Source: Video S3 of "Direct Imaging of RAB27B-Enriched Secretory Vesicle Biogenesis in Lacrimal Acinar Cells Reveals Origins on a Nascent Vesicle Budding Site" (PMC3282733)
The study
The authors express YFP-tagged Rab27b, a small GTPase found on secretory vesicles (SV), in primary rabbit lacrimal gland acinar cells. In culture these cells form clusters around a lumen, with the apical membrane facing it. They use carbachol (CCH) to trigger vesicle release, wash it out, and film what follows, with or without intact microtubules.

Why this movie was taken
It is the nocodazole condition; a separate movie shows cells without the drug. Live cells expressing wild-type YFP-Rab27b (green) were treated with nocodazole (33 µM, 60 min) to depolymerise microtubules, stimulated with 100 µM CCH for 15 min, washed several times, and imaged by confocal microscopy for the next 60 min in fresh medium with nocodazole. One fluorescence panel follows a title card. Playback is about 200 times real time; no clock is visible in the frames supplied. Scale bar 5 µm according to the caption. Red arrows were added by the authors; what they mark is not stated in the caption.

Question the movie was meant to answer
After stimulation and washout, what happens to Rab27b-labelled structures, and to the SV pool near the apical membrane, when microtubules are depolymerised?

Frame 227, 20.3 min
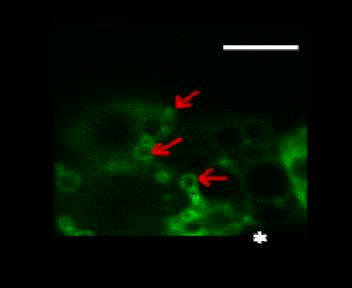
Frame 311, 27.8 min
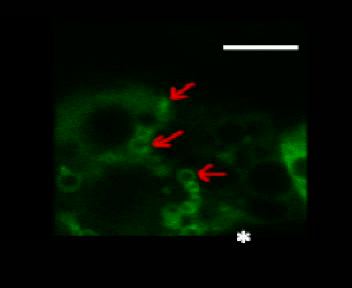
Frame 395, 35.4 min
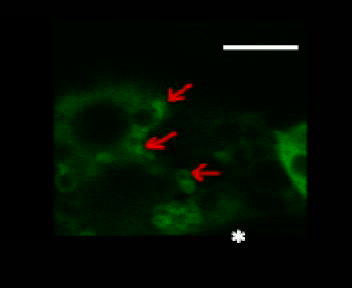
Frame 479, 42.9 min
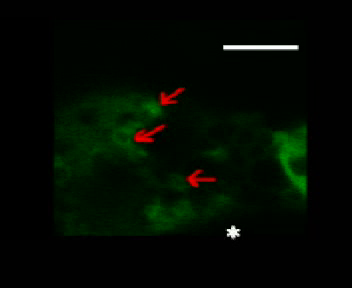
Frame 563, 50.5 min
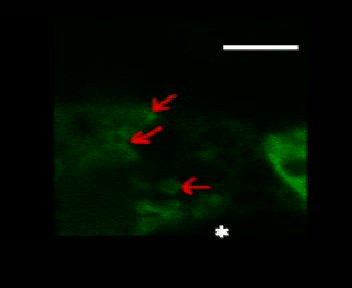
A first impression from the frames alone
Stranded vesicles may line a cell-cell border instead of lying free in the deep cytoplasm. Seen: at 20-30 min the chain, lower ring, small spot, deep pair and upper spot form one winding line leading away from the asterisk. By 48-60 min a sharp boundary separates a hazy cell from a darker one, and the upper and middle arrows sit along it; a thin curved strand at 45-48 min leads along the same edge toward the lower ring. Inference: the arrowed structures may be held at a lateral membrane or a narrow side branch of the lumen, or pressed between a nucleus and the cell edge. If so, the drug phenotype could include misplaced docking as well as absent delivery. The notes raised the margin only for the strand at 45-48 min.

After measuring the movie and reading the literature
Stalled vesicles sit near a possible cell border
In one film of drug-treated tear-gland cells, two of the vesicle structures that failed to reach the lumen stay within about one micrometre of what may be a border between cells, but this closeness is not clearly beyond chance and nothing shows that they are attached there.

What failed comes first. The claim that stalled vesicles are held at a cell border needs a membrane or actin marker, a lumen dye, and matched distances in untreated cells. None exists in these movies. The one test that could be run, distance to the haze step against random positions, gave 0 of 5 frames below P 0.05 (0.062-0.17), on two objects picked by eye in one field.

What is seen: a hazy region (A) meets a darker, vacuole-filled region (C). The step exists from 12.8 min of file time, with haze ratios of about 1.6 early and 2-3 later at y=165. That it is a cell border is inferred. The deep ring pair and the upper spot, 2 of 2 structures measured, stay 0.3-1.0 µm inside it in 5 of 5 frames. A curved strand is visible at about 45-50 min.

The single line does not hold. A second step separates A from a dimmer region B, so the strand would lie at B/C. That step was nearly absent when the strand appeared (11.2 versus 9.1 at frame 523) and clear only later. The lower ring lies about 1 µm off B's haze edge. If A and B are different cells, which is untested, the arrowed structures may not share one cell.

Moving with the edge proves nothing: 5 of 6 tracked objects, on both sides of the step, moved left by 21-25 pixels. The sixth moved 4.5, so the tissue deforms and does not simply slide.

Other material does not help the claim. In one nocodazole recovery stack (Video S1) puncta were no nearer the edge than chance in 4 of 4 cell regions, but this is a projection and the method had no positive control. In untreated Video S2, 2 of 2 nascent vesicles were 2.0-3.2 µm from the outer edge, yet one seems to start beside a hazy region, so the comparison is not matched.

I favour crowding between dark bodies and the cell side, at 40%, and it too is untested; excluding the main dark body still leaves P at 0.06-0.09 in 4 of 5 frames. The authors' trapping at a basal budding site is compatible.

The nearest paper is the source itself, PMC3282733; in what I read it does not measure lateral position. Fig. 2C shows one ring close to a cell edge, and Fig. 3D a few near the basolateral haze. Searches found no other report. What is new is a position of two structures in one movie, with no mechanism shown. The actin images behind Fig. 3 could test it.

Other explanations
1) Authors' reading, vesicles trapped on a basal nascent vesicle site (NVS), about 20%. For: a dark body of about 3 µm beside the pair fits the 2-4 µm NVS. Against: many like bodies in C carry no bright buds; no NVS marker exists. Compatible with crowding. 2) Capture at a lateral membrane or its actin, about 12%. For: 2 of 2 measured structures within about 1 µm in 5 of 5 frames; Rab27 effectors anchor granules in peripheral actin in other cells. Against: 0 of 5 frames below P 0.05; co-motion uninformative; 0 of 1 Video S1 stack; lower ring about 1 µm off the haze edge. Tests needed and impossible here: membrane or actin dye with z-stack, matched untreated border distances. 3) Narrow luminal side branch, about 8%. For: the ring chain leads to the asterisk cluster and the strand ends near the lower ring. Against: 1 strand, about 5-6 min, during focus change; no dark channel seen; B/C step hardly present then. Test needed and impossible here: lumen dye. 4) Optical (z-drift brings unrelated objects into view), about 5%. For: focus change. Against: pair, spot and lower ring tracked from frame 239 to 599, printed scores 0.78-0.97. About 15% is left for none of these.

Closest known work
Nearest: PMC3282733 (opened). Same movie and same stalled vesicles away from the apical membrane after nocodazole; left as new is only their position within about 1 µm of a haze step, 2 structures in 1 movie, not beyond chance. PMC7914720 (opened in passages): Rab27a vesicles near apical and basolateral membranes in mouse lacrimal acinar cells; differs in isoform, species, and no nocodazole in the passages shown. PMC10511049 (review, opened in passages): Rab27 effectors anchor granules in peripheral actin; mechanism only. PMC5496739 (abstract only, a check, not opened): exophilin-8 gathers Rab27-linked granules in cortical actin in another cell type. Seven searches gave no paper on lateral-border alignment of Rab27b vesicles in lacrimal acini after microtubule loss; openly licensed papers only, titles and abstracts.

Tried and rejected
Tracker of a check missed slow sub-pixel drift (objects appeared still while the arrows and edge moved); replaced by a check. First null counted the dark body as free space; redone in a check, which put the pair nearer to typical positions. Edge tracing is unreliable below y=175, where bright rings make the gradient and many points hit the x=199 limit; not used there. Sigmoid fits partly fail; used only to say a second step exists. My earlier statement that the whole field slides is withdrawn: the left ring moved only 4.5 px and the bright neighbour's edge stayed almost still until frame 521. My earlier five- to sixfold late haze contrast is replaced by the y=165 values. Video S1: 3 of 7 tested regions contain the apical cluster (P 0.92, 0.60, 0.955) and are not counted; frame 1753 is blocky. In Video S2, 1 of 2 nascent vesicles starts beside a hazy polygon by eye, so closeness to a haze edge may not need the drug; not measured. Not run: vesicle-to-dark-body distance against chance; positive control for the Video S1 test.

